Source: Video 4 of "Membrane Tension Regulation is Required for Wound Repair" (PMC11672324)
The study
The authors use a two-photon laser to make a small wound in the plasma membrane of cultured primary human umbilical vein endothelial cells (HUVEC), film the repair, and ask whether and how exocytosis, endocytosis and membrane tension take part in it.

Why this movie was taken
It is part of a set examining proteins of clathrin-mediated endocytosis in wounded cells. The cell expresses AP-2 sigma-GFP (green), an adaptor protein marking the early stage of clathrin-mediated endocytosis, and Dynamin-2-pmCherry (red), associated with the late stage leading to vesicle fission; overlap looks yellow. It is a single-panel confocal view, deconvolved to help show AP-2 puncta over cytosolic signal. The red triangle and white circle mark the laser target; white arrows were added by the authors. Frames are 1.56 s apart; the printed clock (minutes:seconds) runs from -00:02 to 02:32, with wounding at 0. Scale bar 10 µm.

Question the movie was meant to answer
Does the distribution of AP-2 and dynamin-2 change after a membrane wound and, if so, when, where, and do the two markers behave alike?

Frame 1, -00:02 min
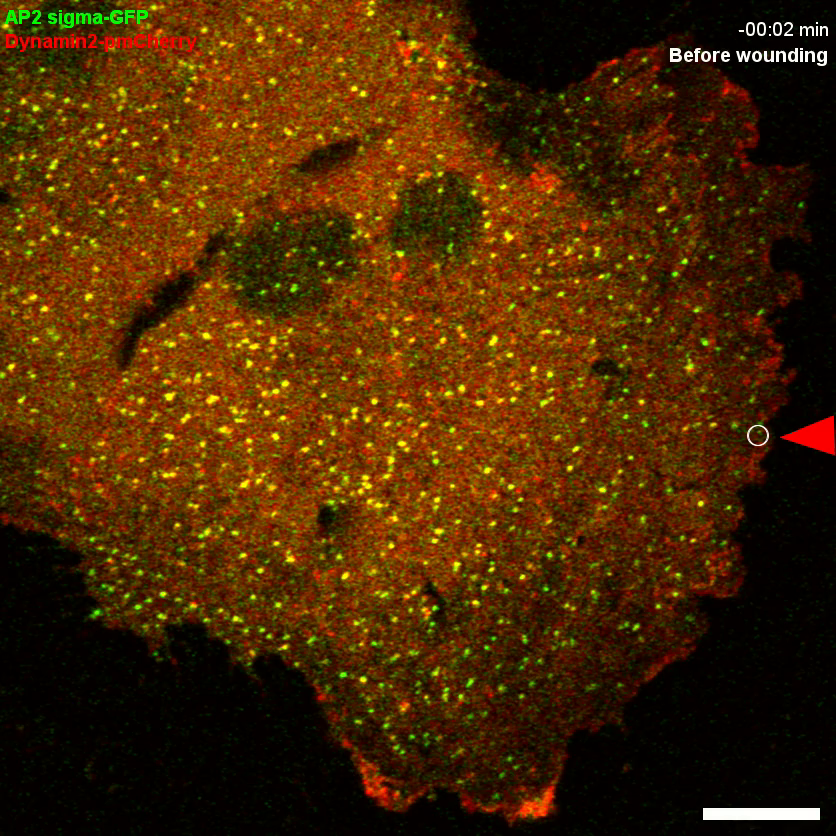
This endothelial cell is taking up membrane at rest through many clathrin-coated pits scattered across its surface. In clathrin-mediated endocytosis, known from other work, AP-2 binds PI(4,5)P2 and cargo at the inner face of the plasma membrane and recruits clathrin. Dynamin-2 then accumulates and, late in the process, wraps the neck of the pit and cuts the vesicle free. Here AP-2 forms discrete puncta; roughly half of those in the cell body, and fewer in the lamella, also carry a dynamin-2 spot, while the others are mostly AP-2 and may be younger pits. A still frame cannot show their age or turnover.

Both proteins also have a diffuse cytosolic pool that could supply new sites; it is weaker in two rounded regions, probably nuclei. Dynamin-2 alone is enriched along ruffled parts of the cell margin and in one patch at the base of the lamella, fitting its known links to cortical actin, so it should not be read as a fission marker everywhere.

The laser target lies in the thin lamella just inside the free edge, where pits are sparser than in the cell body. The membrane is still intact, and neither marker is concentrated there. A hole would let calcium in and disturb membrane tension, and both could alter pit assembly or fission. This frame is the baseline for judging whether the two markers respond together.

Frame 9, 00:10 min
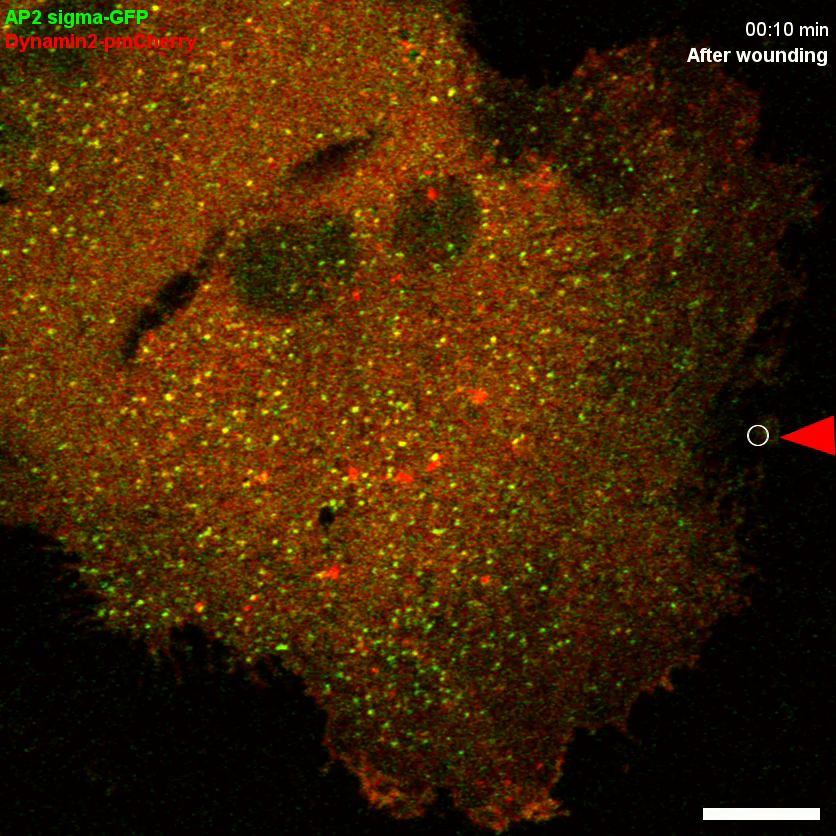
The wound has disrupted the nearby lamella within about 2 s, and the response then reaches the whole cell. Both markers fall by about half around the target, leaving a dark zone; a few AP-2 puncta briefly stay visible there with little dynamin-2, so diffuse protein is lost before membrane-bound coats. Cytosol leakage, thinning and laser bleaching could all contribute. The lamella also contracts: puncta near the wound shift roughly 0.4-0.8 µm toward the cell body.

By 8-10 s AP-2 puncta have dimmed in a gradient, by about half in the lamella and a quarter far away, and dynamin-2 puncta dim with them. In the cell body they keep their positions about as well as pits do later over the same interval, so many coats probably persist. Contraction out of the focal plane could explain this, or calcium-driven PI(4,5)P2 loss could have released part of their AP-2.

Dynamin-2 also fades along the ruffled margin, by more than mCherry bleaching explains, and from about 6-9 s forms bright patches deep in the cell body, mostly without matching AP-2. These are too large for ordinary single pits. In other cells, laser wounding makes cortical actin disassemble and actin assemble deeper within seconds (PMC5140269), so the patches may follow actin. Neither marker has gathered at the wound so far.

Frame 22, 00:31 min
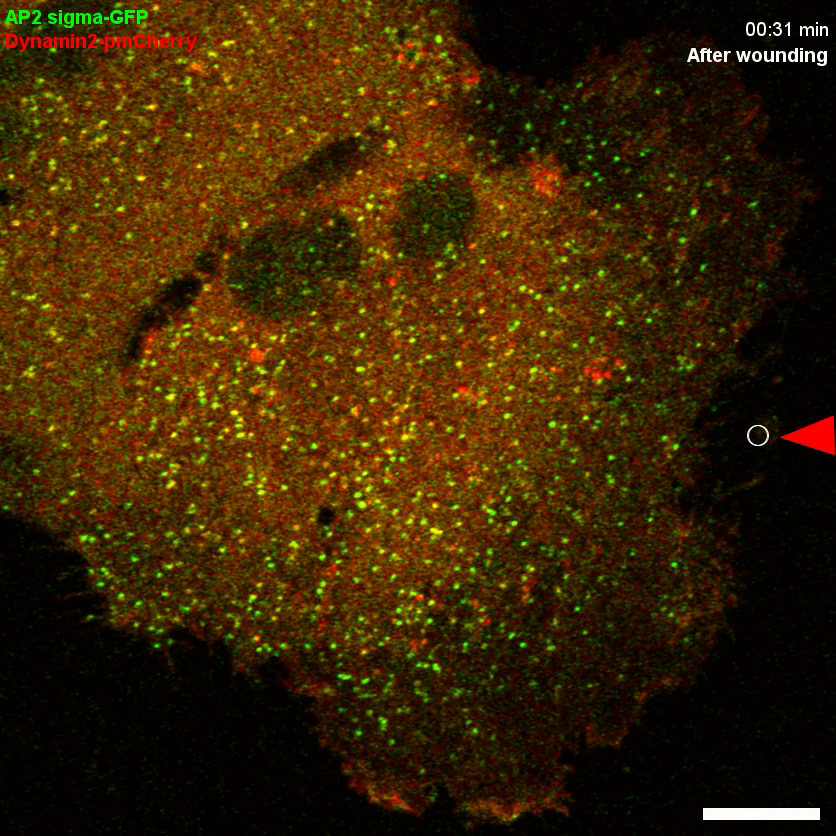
AP-2 puncta are recovering across the wounded cell, so the early dimming was largely reversible. From about 14 s they sharpen, and by 25-31 s they regain nearly their resting contrast in the cell body and most of it in the lamella. In the cell body the returning puncta at about 20 s still lie where pits lay before wounding, as well as normal turnover over that time would allow. This favours coats that persisted, with membrane settling back into focus or AP-2 rebinding to existing coats as calcium falls, over wholesale assembly of new pits. In the flanking lamella movement makes that comparison less certain. Many lamellar puncta carry little dynamin-2, as at rest.

Dynamin-2 follows a different course. Most of its first deep patches fade between about 20 and 31 s, after some 15-20 s, although one persists, while others appear at different sites from about 14-20 s, including one nearer the wound, still mostly without AP-2. Lives of tens of seconds and sizes well above a pit suggest actin-linked or clathrin-independent sites rather than maturing pits.

The lamella has pulled back about 4 µm from the target, leaving thin strands that may be retraction fibres, and neither marker gathers there. Resealing itself cannot be judged from these markers.

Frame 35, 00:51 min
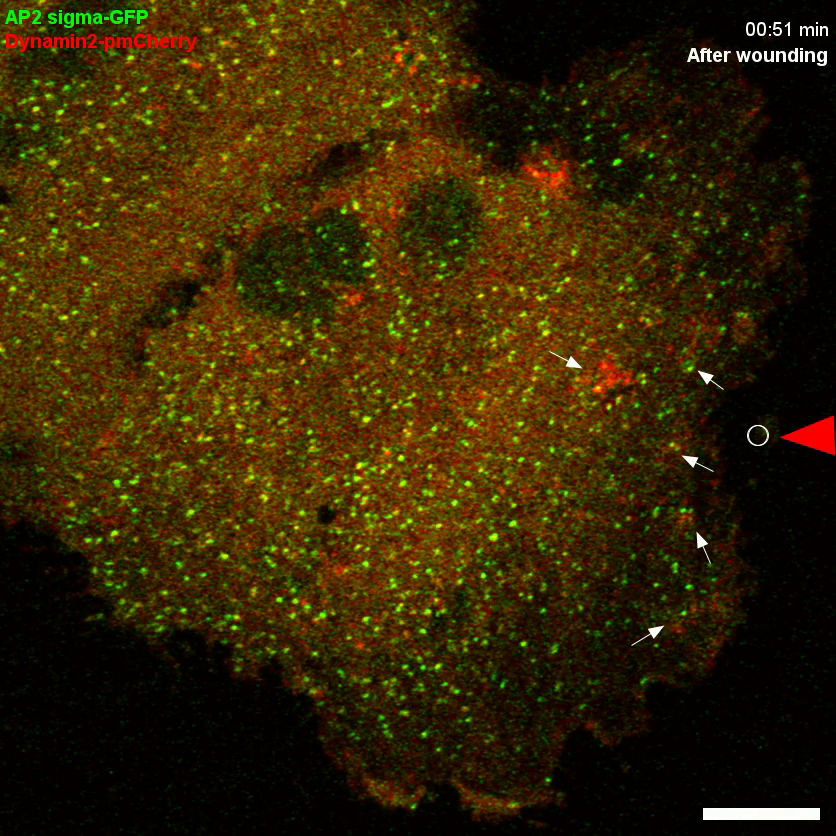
Dynamin-2 is now building a longer-lived assembly on the wound-facing side of the cell. The patch nearest the wound, about 14 µm from the target, nearly doubles in area between 31 and 42 s into an irregular cluster roughly 4 µm wide and persists to 51 s. The patch at the lamella's base, already there before wounding, also enlarges to about one and a half times its resting area. AP-2 puncta mostly border the cluster rather than match it, so it is probably an actin-rich structure or a clathrin-independent uptake site, although dynamin-2 alone shows no fission.

From about 37-42 s, small dynamin-2 spots stand out in the lamella facing the wound, some beside or overlapping AP-2 puncta, as the authors' arrows indicate. The overlap is well above chance, so some could be pits nearing fission, but it is no more frequent than before wounding and the spots are few and faint. Ordinary pit activity returning to the lamella would look the same.

The lamella also begins to refill the dark zone, its edge advancing about 1 µm toward the target with faint dynamin-2 along it, probably through renewed actin-driven protrusion. Neither marker collects at the target itself.

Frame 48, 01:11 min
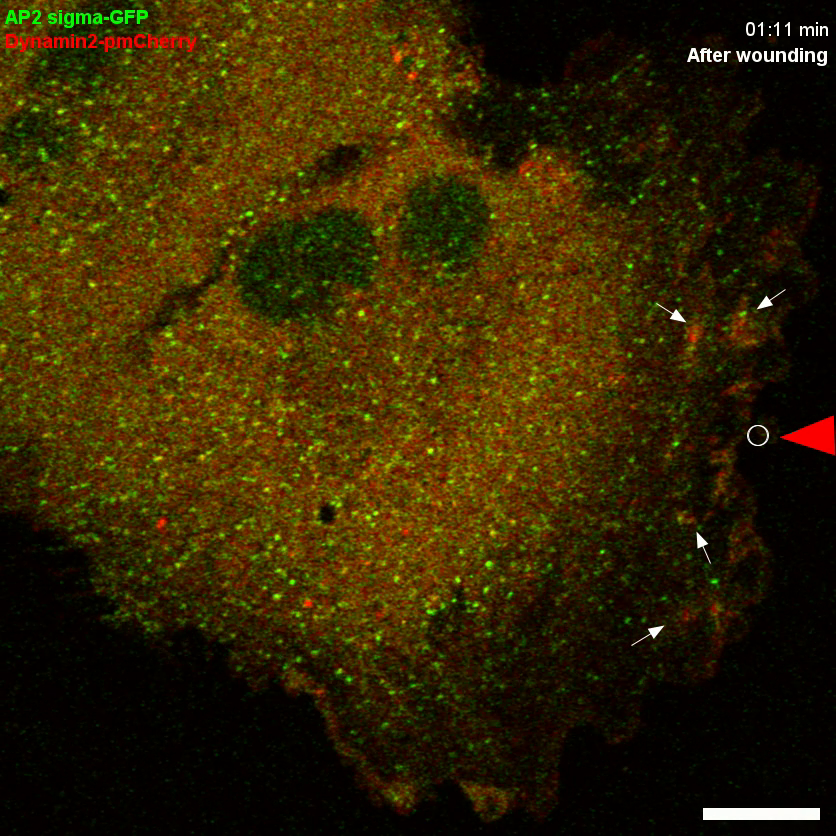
The lamella is re-advancing over the wounded zone, and dynamin-2 now stands out there rather than in the cell body. The free edge moves about 2-3 µm to within roughly 1 µm of the target, and from about 60-65 s dynamin-2 brightens in curved bands just behind it, about 3 µm from the target, and in patches about 10 µm away. These shapes suggest actin-driven ruffles. In other cells lamellipodia form beside laser wounds as the calcium-driven actin response ends (PMC5140269), and in HUVEC wounded this way resealing takes about 30 s (PMC10161044), so this is probably remodelling after resealing, which is not reported here.

Diffuse AP-2 rises in the same bands nearly in proportion to dynamin-2, so thicker cytoplasm in a ruffle may account for much of both. A few small spots with both markers may be late pits.

The large cluster 14 µm from the target shrinks from about 57 s and is nearly gone by 70 s. AP-2 puncta dim over much of the cell at the same time while the nuclei become sharper, so the focal plane has probably moved above the basal membrane. The cluster may therefore have been basal and partly left focus, and the dimming cannot be read as lost endocytosis.

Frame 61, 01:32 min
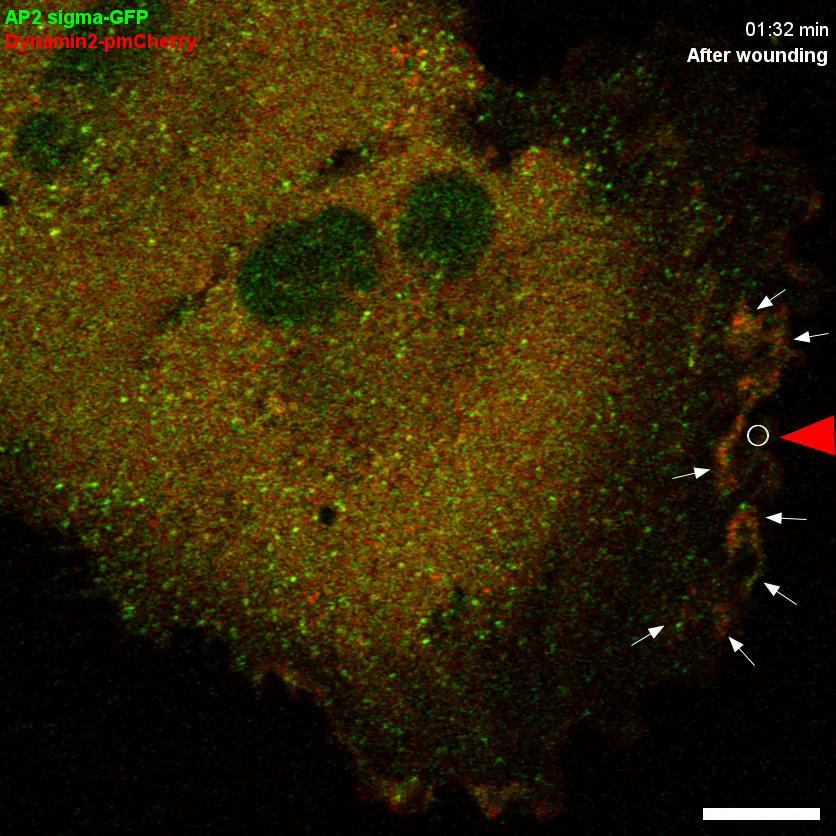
Dynamin-2 is consolidating into a margin-hugging array on both sides of the wound. The inner patch about 10 µm from the target thins by about 78 s to a faint strand with sparse AP-2 puncta, and a small spot nearby fades. Meanwhile the outer bands thicken, and by 85-92 s they form a nearly continuous strip passing within about 2 µm of the target, with a loop about 8 µm away. The patch on the opposite flank also brightens.

Folded or curling membrane ruffles, driven by branched actin, could produce these strips and loops; closing ruffles can take up membrane by macropinocytosis, but no vesicle is seen to separate here. A faint veil of lamella beyond the strip suggests that parts of it lie behind the true edge.

AP-2 is fainter here but has risen in the strip nearly in step with dynamin-2, mostly as diffuse signal with few puncta. Compared with the cytosol of the cell body, dynamin-2 is only modestly favoured over AP-2, about as it was at this margin before wounding. A thicker fold holding both proteins therefore explains much of the strip, with some extra dynamin-2 that coated pits need not supply. The nuclei sharpen further as basal puncta fade, consistent with a higher focal plane, which could also make raised ruffles clearer. Neither marker forms a focus at the target.

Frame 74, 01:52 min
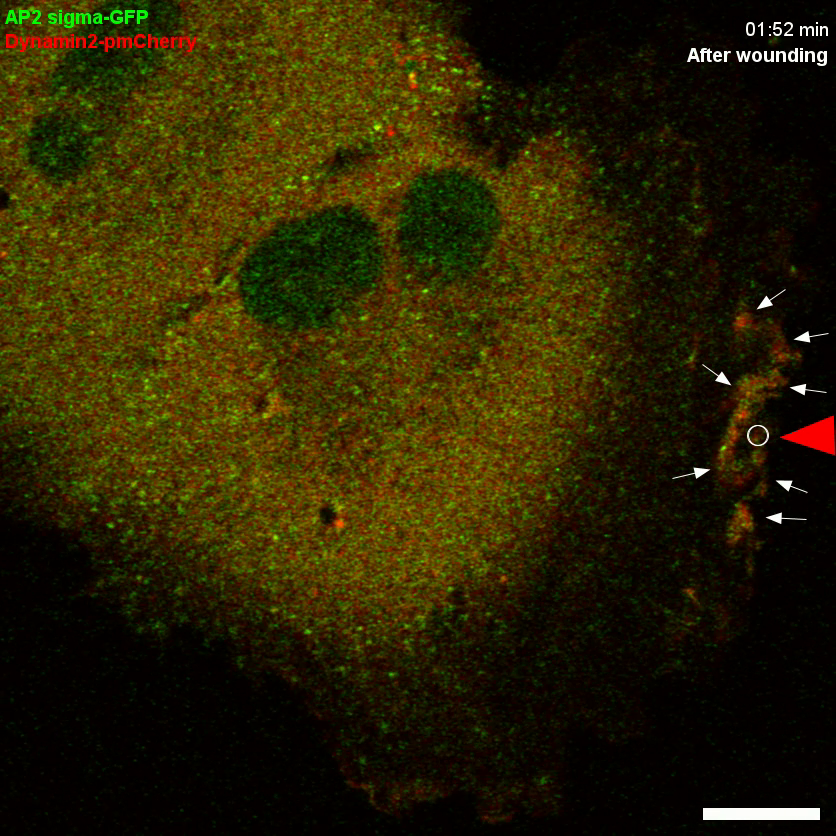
Both markers are now concentrating in the fold beside the wound, with dynamin-2 the stronger. Between about 98 and 112 s the strip beside the target thickens, joins the band on one flank and curls into an elongated loop. Its inner limb stays about 2 µm from the target, while a fainter outer limb becomes clear on the target's other side. The loop about 8 µm away loses its trailing limb and shrinks to a compact patch.

This looks like a ruffle folding around the damaged edge, probably driven by actin. It could fold or take up damaged membrane, but neither closure nor vesicle release is visible.

AP-2 increases in the fold nearly in parallel with dynamin-2. Most of this overlap is diffuse and could simply be cytosol in a thicker fold, although one or two puncta on its inner limb may be coated pits there.

Farther away the lamella and its small dynamin-2 patches dim, but both markers fall there equally. Together with fading AP-2 puncta and sharper nuclei, that points to thin lamella leaving a still-rising focal plane rather than to protein being drawn toward the wound.

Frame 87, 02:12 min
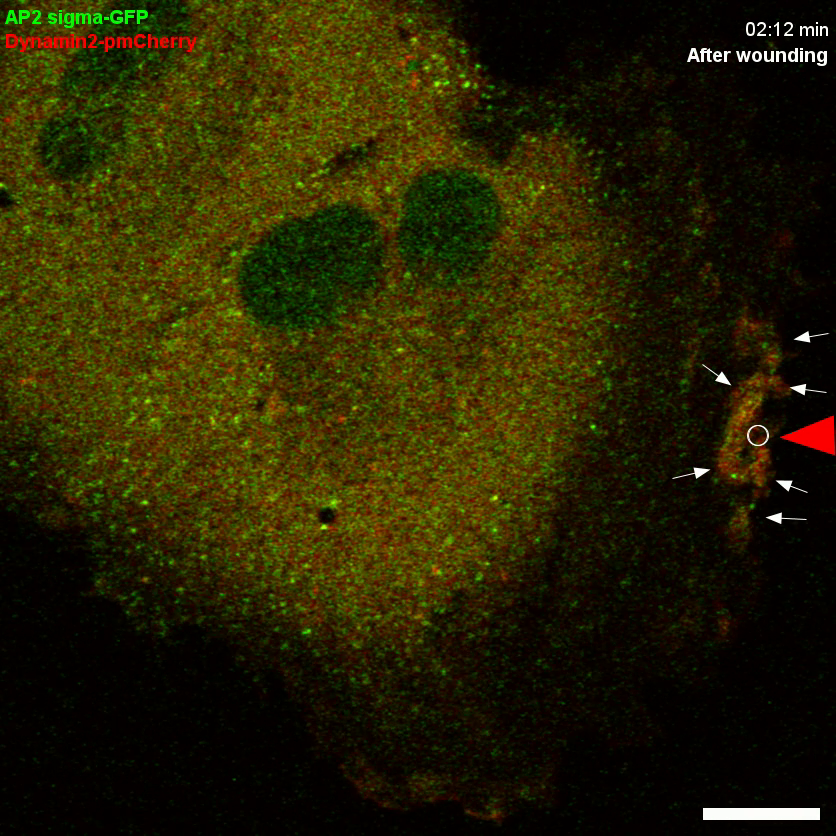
Dynamin-2 keeps accumulating at the wound margin while its flanking sites decline, and AP-2 rises with it. The folded structure about 9 µm long becomes more compact: its limb on the cell-body side thickens, and from about 123 s its lower end fills in and joins the shorter outer limb, leaving only a narrow dark gap beside the target. Meanwhile the patches about 8-10 µm away on both flanks fade. By 131 s dynamin-2 in the fold is about as bright as cell-body cytosol, and AP-2 nearly so, in what had been thin lamella, so the fold has probably become thick. Actin-driven folding or contraction of the damaged edge probably explains this better than a cluster of pits, but a closed ring or a resealed hole cannot be inferred.

A bright AP-2 punctum appears at the fold's lower end from about 125 s and persists to 132 s. A coated pit may therefore be forming within the fold, although most of the overlap remains diffuse.

Elsewhere AP-2 puncta persist while the nuclei look unchanged, so the focal rise has probably stopped, and clathrin-coated sites have not been lost cell-wide. Dynamin-2 puncta are now hard to see, but mCherry has faded by nearly half across the cell, so this is not evidence of lost fission.

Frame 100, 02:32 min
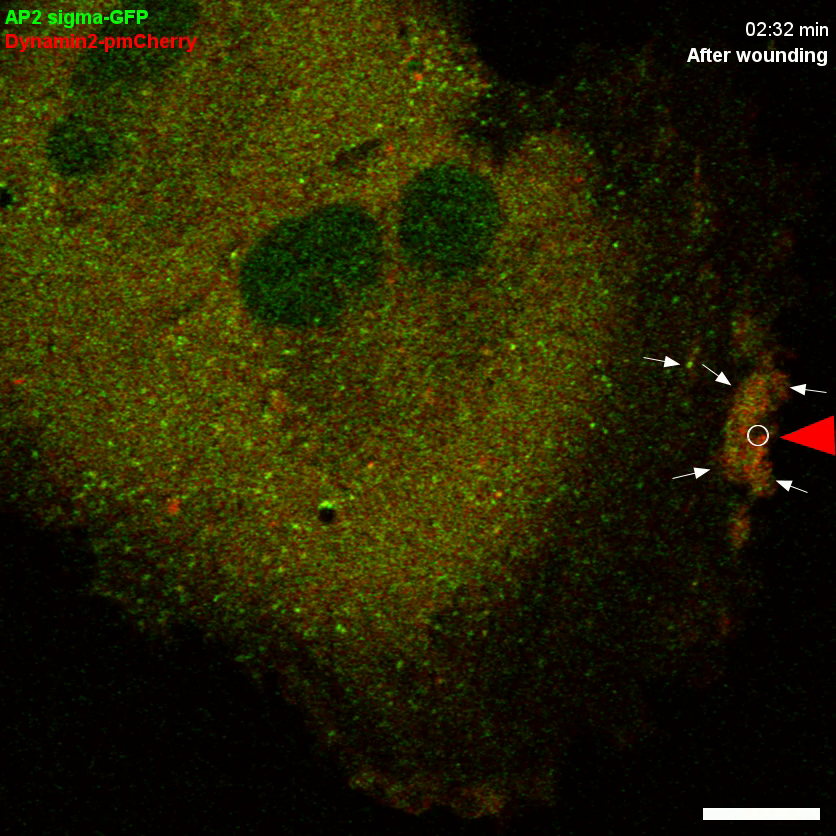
Dynamin-2 now covers the wound target itself, as the folded margin closes into one compact patch. The narrow gap between its two limbs fills from about 138 s and is largely gone by 146 s, leaving dynamin-2 across roughly 10 by 4 µm. The damaged edge is probably collapsing or folding together through actin, although lamella growing over the site is possible. Whether the membrane has resealed is not reported. The flanking loop on one side weakens, but the small patch about 8 µm away on the other persists.

Diffuse AP-2 rises in the patch as well, so the two markers build up together; dynamin-2 is favoured by about a third to two fifths relative to cell-body cytosol. A thick fold explains most of this shared rise, with a modest dynamin-2 excess that could be actin-linked. The AP-2 punctum at the fold's lower end is still bright at about 140 s and then fades by about 148 s, as a finished or abandoned pit would.

Meanwhile another AP-2 punctum brightens in the lamella about 8 µm from the target from about 141 s, on the old strand of dynamin-2. It peaks near 150 s with slight dynamin-2 overlap and is still bright in the last frame, so it may be a growing pit, but no fission is seen. Coated sites therefore form or persist near the wound late on, but they make up little of the main accumulation.

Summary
At rest, this endothelial cell carries many AP-2 puncta, about half with dynamin-2 in the cell body, consistent with clathrin-coated pits at different stages; dynamin-2 also lines its ruffled margin. Wounding disrupts the nearby lamella within about 2 s, and both markers drop there. AP-2 puncta dim by 8-10 s, by about half near the wound and a quarter far away, then largely recover by 25-31 s, in the cell body at their old positions. Dynamin-2 fades along the margin and forms patches deep in the cell body lasting tens of seconds. From about 45 s the lamella re-advances, and dynamin-2 brightens in bands behind its edge, by 85-92 s in a strip about 2 µm from the target. This strip folds around the target by 112 s and covers it by 146 s, with diffuse AP-2 rising nearly in parallel. Actin-driven protrusion and folding probably build this structure, after the roughly 30 s that resealing takes in similarly wounded HUVEC (PMC10161044). The sequence resembles a calcium-driven actin reset, in which cortical actin is lost within seconds and later gathers at the wound (PMC5140269). Pit turnover, vesicle release and resealing are not resolved, and a focal plane rising from about 60 to 112 s partly explains the loss of basal puncta and of lamellar signal.

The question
Partly answered. Both markers change, alike in some ways and differently in others. Their puncta dim together early. Dynamin-2 alone leaves the margin and forms AP-2-poor patches in the cell body (about 6-70 s). At the wound the two then rise together: between 92 and 147 s, relative to cell-body cytosol, dynamin-2 increases nearly threefold and AP-2 about 2.6-fold. A thicker fold holding more cytosol explains most of that shared rise; dynamin-2 exceeds AP-2 by only about a third to two fifths, little more than at this margin at rest. A few AP-2 puncta do appear late, in the fold (125-145 s) and about 8 µm away (from 141 s), so local coated pits late in repair are plausible, but AP-2 and dynamin-2 spots do not overlap near the wound more often than before wounding. Fading mCherry and focal drift prevent a cell-wide comparison of pits. One cell, without an unwounded control or membrane or volume marker, cannot show whether either protein is needed for repair.

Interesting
1. Dynamin-2 forms patches up to 4 µm wide in the cell body, mostly without AP-2, from about 6 s to 70 s. The largest vanishes together with basal AP-2 puncta as the focus rises, so it may lie on the basal side rather than in dorsal ruffles; deep actin assembly or clathrin-independent uptake are possible. Their presence is fairly certain, their identity is not. Test: co-image actin, cortactin and endophilin with a fluid tracer in z-stacks, and remove INF2 or inhibit Arp2/3.

2. AP-2 puncta dim and recover within about 30 s, most strongly near the wound. Because many return at their old positions, the coats probably persisted: either contraction moved them out of focus, or calcium-driven PI(4,5)P2 loss briefly released part of their AP-2. Confidence in the second is low. In myoblasts, focal injury suppressed clathrin-mediated endocytosis for the first minutes (PMC10667805). Test: TIRF or fast z-stacks with calcium and PI(4,5)P2 reporters, with and without external calcium or phospholipase C inhibition.

3. Nuclei in focus retain about 80% of the cytosolic AP-2 sigma-GFP signal but only about 45% of dynamin-2. Some tagged sigma subunit may be unassembled and small enough to enter nuclei, so diffuse GFP need not report working AP-2. Confidence is moderate; autofluorescence is possible. Test: tag AP-2 at its endogenous locus, measure free sigma biochemically, and normalise the wound signal to a cytosolic volume marker.

